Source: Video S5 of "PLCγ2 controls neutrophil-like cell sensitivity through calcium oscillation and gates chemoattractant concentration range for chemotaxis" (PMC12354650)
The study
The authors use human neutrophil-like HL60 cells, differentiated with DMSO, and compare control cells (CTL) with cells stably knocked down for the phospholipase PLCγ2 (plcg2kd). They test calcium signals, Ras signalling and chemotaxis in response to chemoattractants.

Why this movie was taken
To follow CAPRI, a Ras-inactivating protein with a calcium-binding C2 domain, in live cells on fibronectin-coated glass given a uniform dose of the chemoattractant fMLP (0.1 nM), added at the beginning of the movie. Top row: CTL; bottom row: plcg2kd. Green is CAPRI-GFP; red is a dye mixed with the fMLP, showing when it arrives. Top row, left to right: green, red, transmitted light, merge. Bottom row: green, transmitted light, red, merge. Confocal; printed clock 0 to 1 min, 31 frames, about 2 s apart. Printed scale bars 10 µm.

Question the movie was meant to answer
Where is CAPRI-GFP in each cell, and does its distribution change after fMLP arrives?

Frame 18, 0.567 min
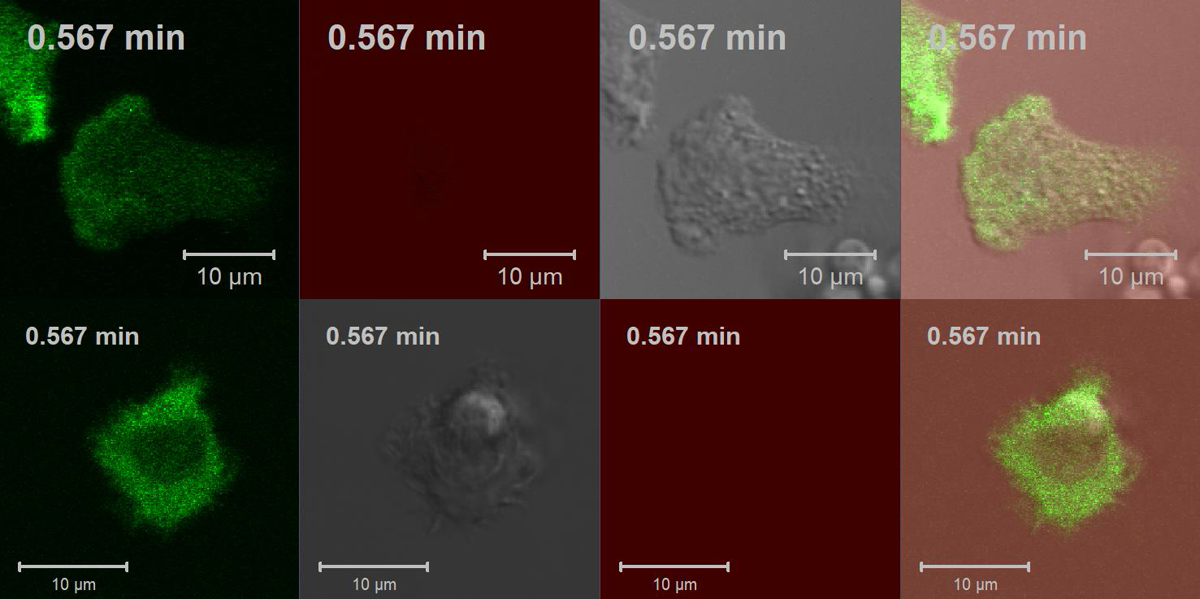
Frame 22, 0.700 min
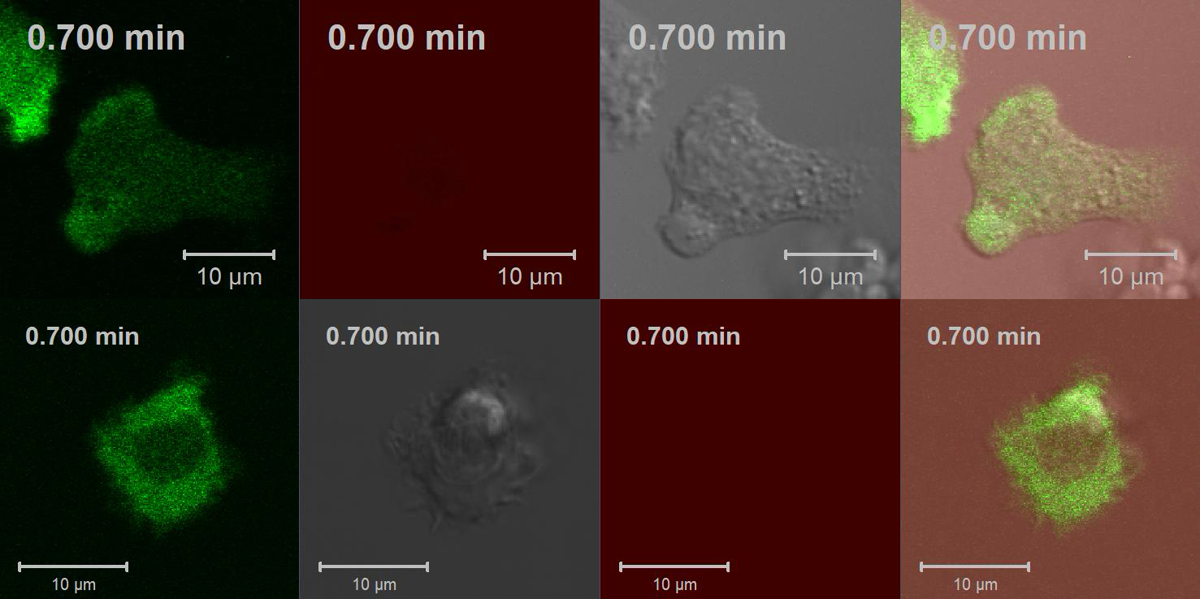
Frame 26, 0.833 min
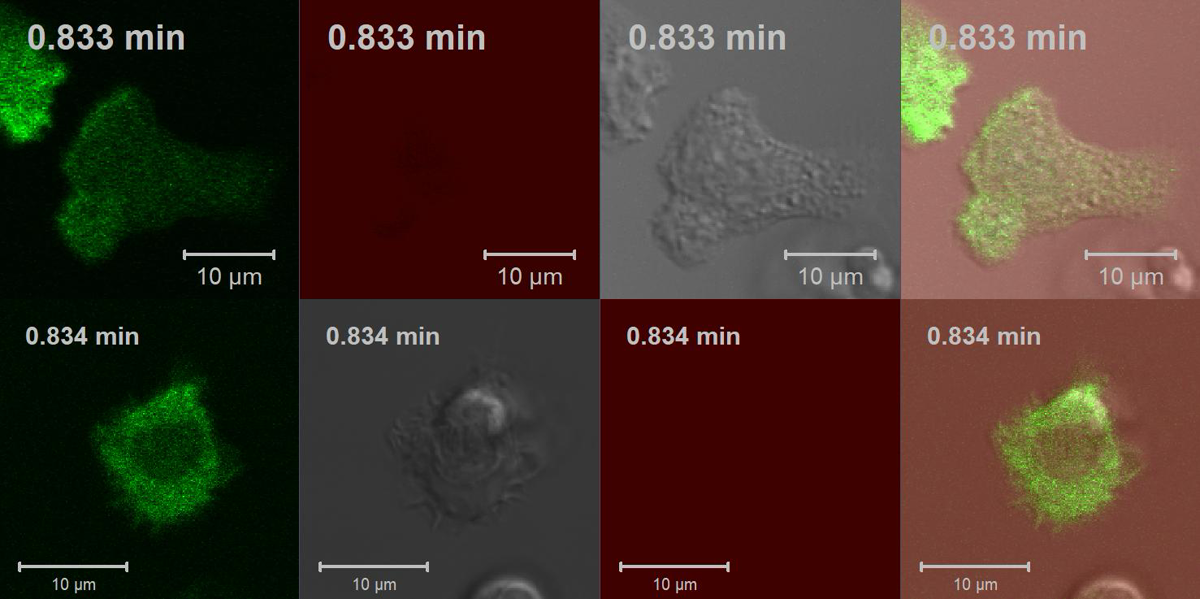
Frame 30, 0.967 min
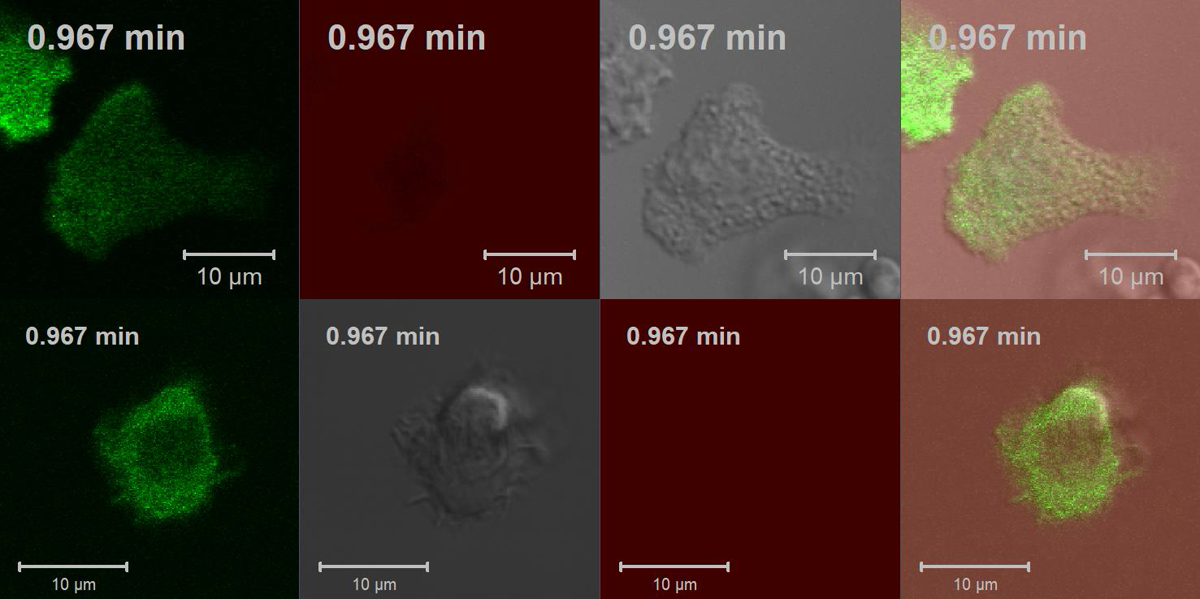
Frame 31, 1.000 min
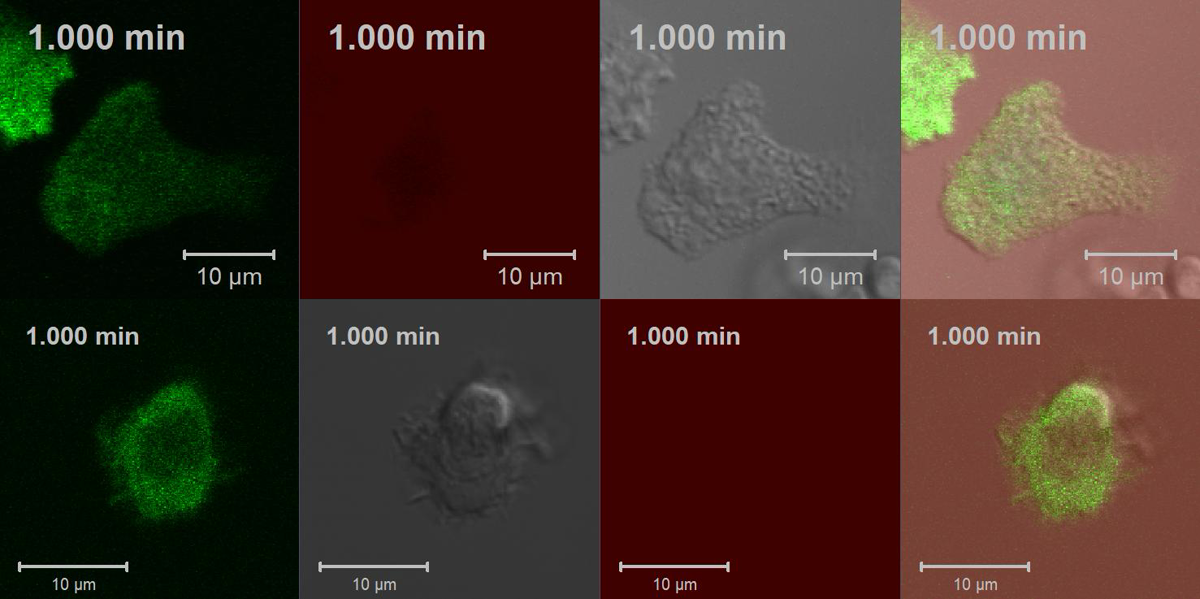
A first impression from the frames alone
CAPRI leaves the front border when the edge retracts and returns when it re-advances. Seen: the band behind the front exists before fMLP. It falls to about 0.9 times the deeper cytoplasm as the edge draws back (0.700 min) and returns to about 1.3 times as that edge pushes out again (0.833 min), while the upper lobe keeps a thin line throughout. Known: CAPRI's C2 domains bind membrane when calcium rises, and CAPRI is found at the front of chemotaxing HL60 cells. Inference: CAPRI may be gated locally by edge activity (calcium microdomain, phosphoinositide, Ras-GTP or actin) instead of by a cell-wide calcium rise. That would make it a local brake that follows each pseudopod. A ruffle or tilted membrane at advancing edges could mimic this.

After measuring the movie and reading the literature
CAPRI fades where a cell's front pulls back
In one crawling neutrophil-like cell, a bright zone of the Ras-inhibiting protein CAPRI faded and came back in two of three episodes in which part of the front pulled back, but without a membrane or free-dye control in that cell the cause is untested, and loss of the thin front sheet itself is the simplest reading.

The decisive control, a membrane marker or free fluorophore in the same cell, does not exist here, and the only other CAPRI movie did not support the rule by correlation (0 of 2 cells). What follows is therefore about one cell.

CAPRI switches Ras off and is known to gather at the front of crawling neutrophil-like cells. The first reader noticed that its border vanishes from the stretch between two lobes as that stretch pulls back, and then returns.

That change is real. The edge withdrew about 1.4 µm, fastest at frames 20-21, stalled until about frame 24 and then advanced past its old position. CAPRI just inside fell from about 60 to 32 grey levels and recovered to 53-55, while cell centre, tail and total hardly changed. The minimum came 4-8 s after the fastest retraction, and the bright region was a zone about 2 µm deep rather than a membrane line.

The wider claim is weaker. Of three retraction episodes in this cell, CAPRI fell and returned in two (frames 19-22 and 8-10) and rose in the third (frames 5-6). One neighbouring row block did not fall. The upper lobe did not keep its line: it also dropped to about 1.0 at frames 20-22. The front advanced at frames 2-4 without brightening. A narrower band recovers only partly.

What could cause it? Transmitted light shows a thin sheet folding back, a cleft beside a swelling lower lobe, then a new sheet. I infer that CAPRI largely went and came with the sheet. In other cells a membrane marker alone lost border signal more after retraction than after protrusion in two of four cells, and not in the other two, so geometry can mimic the effect but need not. The signal also fell at fixed positions inside the old sheet, so some true release, or movement into the lower lobe that brightened at the same time, is plausible. Dye exclusion beneath the body tracked the notch ratio (rho 0.56), making a shift of optical section a partial confound, though it began about four frames earlier and the upper lobe does not follow it.

Figure 2C of the source paper shows this cell with arrows on the two lobes and the dim stretch unmarked; the text says only that CAPRI sits at leading fronts. The nearest paper opened, PMC9630474, places CAPRI with F-actin and active Ras at the front; split HL60 fronts lose Cdc42 activity similarly. What remains new is a time course in one cell. Imaging CAPRI with a membrane marker and a free fluorophore in many cells would decide whether CAPRI itself is released.

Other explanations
1. CAPRI unbinds because a local front cue (PIP3, F-actin/Rac, calcium, Ras-GTP) is lost: about 22%. For: 2 of 3 retraction episodes in this cell; absolute loss with unchanged cell centre; velocity-to-ratio rho 0.32 (0 of 21 circular shifts reach the maximum) or 0.37 (3 of 20 reach it) at 6-8 s lag, the lag chosen after looking. Against: no zero-lag link (rho -0.08, -0.02); frames 5-6 rise; frames 2-4 advance with falling ratio; 0 of 2 Video4 cells by correlation. Cue untested.
2. Change of optical section or cell height: about 16%. For: dye exclusion under the body (thickness/focus proxy) is lowest after dye arrival in the block fr 18-25 (about 12,000-15,500; 68,600 at fr 8; 48,500 at fr 31), and follows the notch ratio (rho 0.56, fr 4-31; 0.52, fr 16-31) and, inversely, the lower lobe (-0.61; -0.73). Against: it fell at fr 18, about 4 frames before the CAPRI drop; the upper lobe does not follow it (rho -0.20). It cannot be tested at the edge, where the red channel is flat at 56.
3. Bleaching, scaling, mask error or noise: about 2%. Deep signal does decline from 65 to 39 over fr 1-14, but is steady through the main event; transmitted light shows the same edge motion and consecutive frames differ.

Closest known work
NEAREST: PMC9630474 (opened, passages read). CAPRI sits at the leading front of chemotaxing HL60 cells, colocalises there with F-actin and active Ras, is partly recruited by PIP3, and goes to the membrane without active Ras. What is left as new: only the time course, a fall 4-8 s after fastest retraction and a return on re-advance, in one cell.
PMC12354650 (source, passages read): CAPRI at leading fronts of CTL cells; no loss on retraction described in passages read.
PMC10150694 (opened, passages read): split HL60 fronts; Cdc42 activity diverges as the losing front slows and retracts. Same type of behaviour, different molecule.
PMC9745196 (opened, passages read): Dictyostelium relative C2GAP2 at protrusions and leading edge; different organism.
PMC10553818 (opened, passages read): local negative feedback on Rac at HL60 fronts; the local-brake idea by another route.
PMC7949024 (search listing only, not opened): Myo9b, a local RhoGAP in cell motility.

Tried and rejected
Zero-lag correlation of edge velocity and border ratio over the front: rho -0.18 (narrow band, fr 4-30), 0.04 (fr 20-30), -0.08 (wide band) - no simultaneous coupling; with row-local reference it was -0.29. Positive only at lags of 2-5 frames, dominated by one episode and chosen after looking.
Dye exclusion as a thickness correction at the edge: fails, red is flat there.
First narrow-band polar analysis of control movies: replaced by a wider band with lags. Masks there are imperfect (Video9 interior hole, ruffles cut off), so those values are weak. Green-to-membrane ratios of other probes gave mixed results and say nothing about CAPRI.
plcg2kd cell of this movie: no correlation (rho 0.03), mask failed at frame 31, few fast movements.
Video6 and Video7 (Ras probe) were not opened: the five-movie limit was used.
A check read an unrelated paper through a mistyped identifier and is not used.

